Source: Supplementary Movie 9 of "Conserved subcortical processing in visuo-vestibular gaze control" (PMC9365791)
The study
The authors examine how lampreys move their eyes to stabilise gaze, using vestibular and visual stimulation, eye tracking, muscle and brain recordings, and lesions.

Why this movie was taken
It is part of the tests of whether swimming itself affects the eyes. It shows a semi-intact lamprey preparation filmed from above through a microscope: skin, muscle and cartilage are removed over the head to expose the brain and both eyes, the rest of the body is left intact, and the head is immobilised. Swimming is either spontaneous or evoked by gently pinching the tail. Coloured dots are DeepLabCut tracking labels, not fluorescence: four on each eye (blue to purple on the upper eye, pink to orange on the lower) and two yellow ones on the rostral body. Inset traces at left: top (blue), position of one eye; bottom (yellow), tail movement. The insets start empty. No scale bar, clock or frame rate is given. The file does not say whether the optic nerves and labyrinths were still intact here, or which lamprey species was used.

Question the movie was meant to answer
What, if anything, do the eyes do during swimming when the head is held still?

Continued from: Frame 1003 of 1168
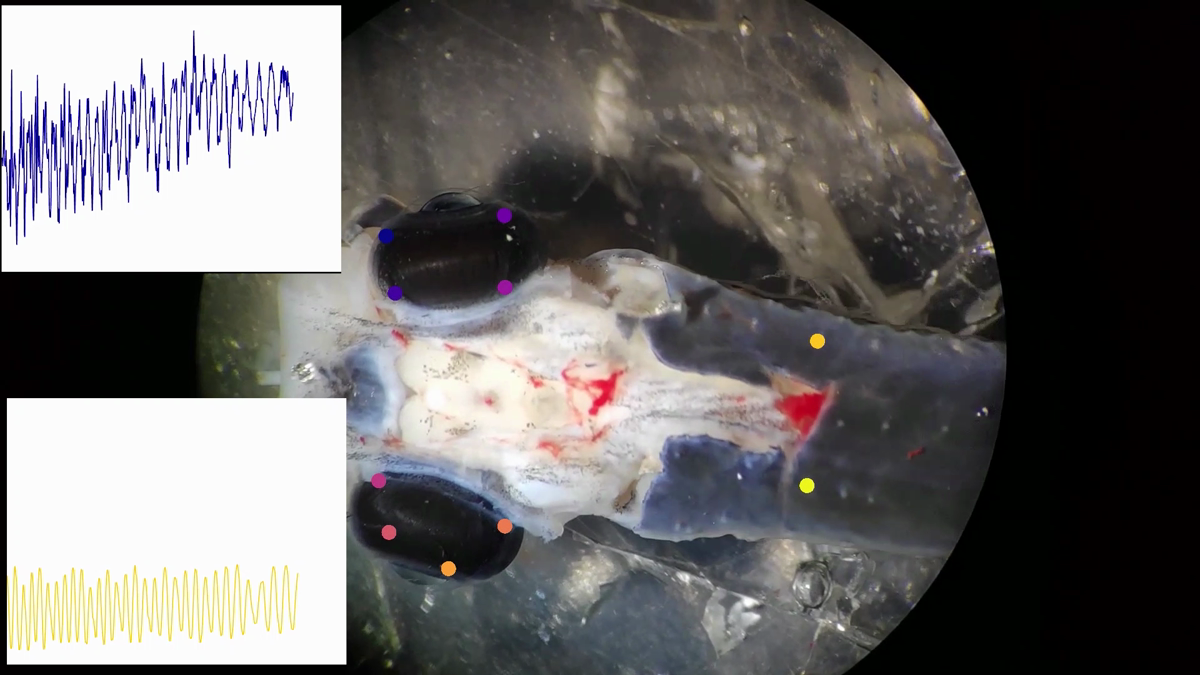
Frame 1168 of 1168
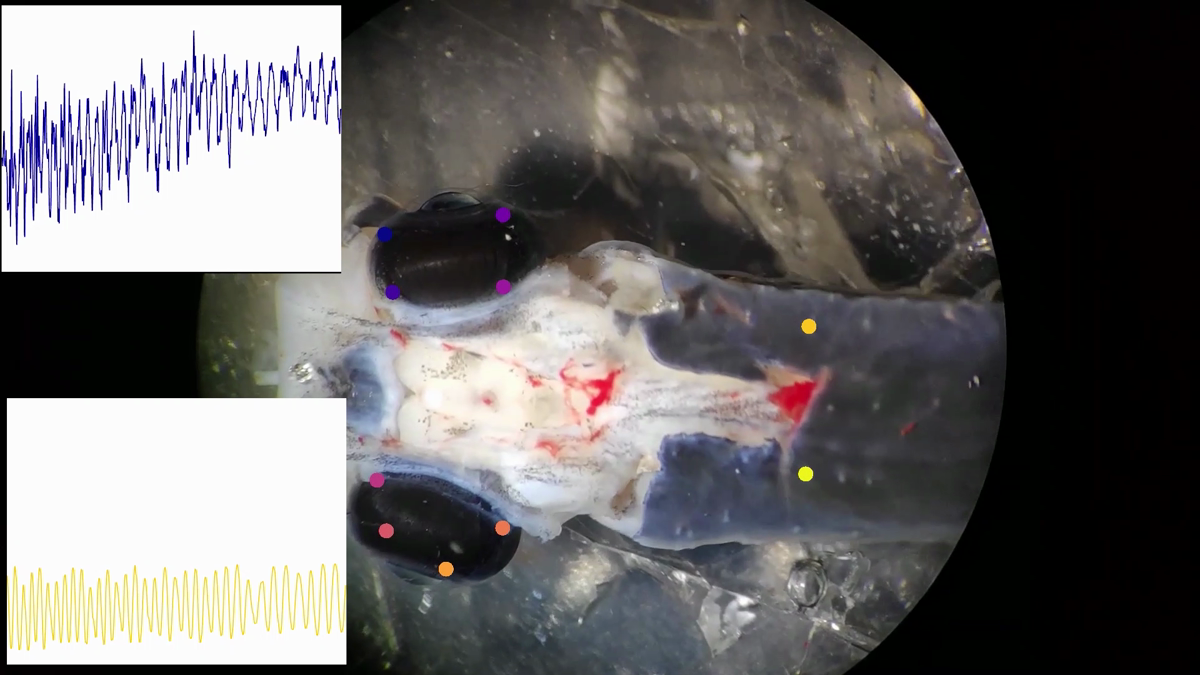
The spinal network holds its slower rhythm to the end, with about four cycles at just over 40 frames each and mostly full-sized strokes. The weak stroke seen earlier was therefore transient, and steady loss of drive looks less likely than my last note suggested. In the latest cycle the trunk snaps from a folded lower-eye-side bend through straight, pauses in the opposite bend, then returns past straight as the folds relax, so left-right alternation is intact.

Both eyes still turn together once per stroke, the upper eye's caudal end inward and the lower eye's outward as the upper-eye-side bend releases. The upper eye's swing has shrunk to a little over two degrees, while the lower eye keeps about four. The command may have become unequal between the eyes, or the upper eye may be nearer a mechanical limit, since its inward turns shrink most.

Overall, conjugate rhythmic eye motion persists with the head almost still, so large head rotation is not needed. A locomotor command copy is plausible. Body-stretch feedback and visual input remain possible, and traction less so, but nerve recordings or lesions would be needed to decide.

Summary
In lampreys, spinal excitatory networks drive each side while crossed inhibition makes the sides alternate, and brainstem motoneurons separately control six muscles per eye. Here the trunk started bent toward the lower-eye side, swung through straight to the upper-eye side (frames 1–16), then reversed and bent the other way (22–31). It continued for about 34 cycles, with skin folds and flank shortening swapping sides. Cycles lengthened from roughly 28 frames early to 35 by mid-movie and about 42 after frame 850, where one stroke was weak. Stroke size then recovered, so rhythm slowed without lasting loss of strength. No frame rate is given, so these are not times in seconds.

Both eyes turned once per stroke from the first cycle to the last, in the same rotational sense. Each swung through about two to five degrees: the upper eye's caudal end turned inward, and the lower eye's outward, as the upper-eye-side bend was released, then both reversed. The early eye trace looks irregular because it follows the sideways position of the upper eye's rostral end and includes head jolts; the rotation itself is regular.

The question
Largely answered for what the eyes do. With the head almost still, the two eyes make conjugate turns at the swimming tempo and slow with it. The front of the brain rotates only about half a degree, nearly in step with the trunk. A vestibulo-ocular reflex of gain one or less, driven by that rotation, could not produce turns this large.

The eyes lag the rostral trunk by about a quarter cycle at every tempo, whereas tissue just behind them moves in step with the trunk. Traction alone is therefore unlikely, though a lagging mechanical pull is not ruled out. A locomotor signal to eye motoneurons, either a command copy or stretch feedback, is the best explanation. The movie cannot tell these apart, and vision or responses to small sideways head jolts remain possible.

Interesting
First, the eyes' delay lengthens with the cycle, from about seven frames to ten, so phase is kept rather than time. In *Xenopus* tadpoles, eye-nerve bursts follow rostral spinal bursts at a fixed latency, and the eyes turn opposite to the mid-caudal tail; in lampreys, intersegmental delay varies with swimming frequency (PMC6216112). The lamprey eyes may be timed to oppose a trunk region farther back, which is a guess. Fairly sure of the constant phase. Test: record eye-muscle nerves and ventral roots along the cord at different tempos, after blocking neuromuscular transmission.

Second, during the weak stroke near frame 855 the trunk's peak speed halves, but the eyes turn nearly as far as in neighbouring strokes. Cycle by cycle, eye swing hardly follows trunk swing. This favours a neural signal over drag. Moderately sure, because only one stroke was that slow. Test: bend a passive body at matched sizes and speeds.

Third, the upper eye's swing falls from about four degrees in mid-movie to a little over two, mainly through smaller inward turns, while the lower eye's stays near four and trunk strokes keep their size. The upper eye's resting angle also shifts about three degrees, caudal end outward. This could be a tonic oculomotor change, fatigue or a mechanical limit. Fairly sure of the change, unsure of the cause. Test: record both eyes' muscles through long bouts.

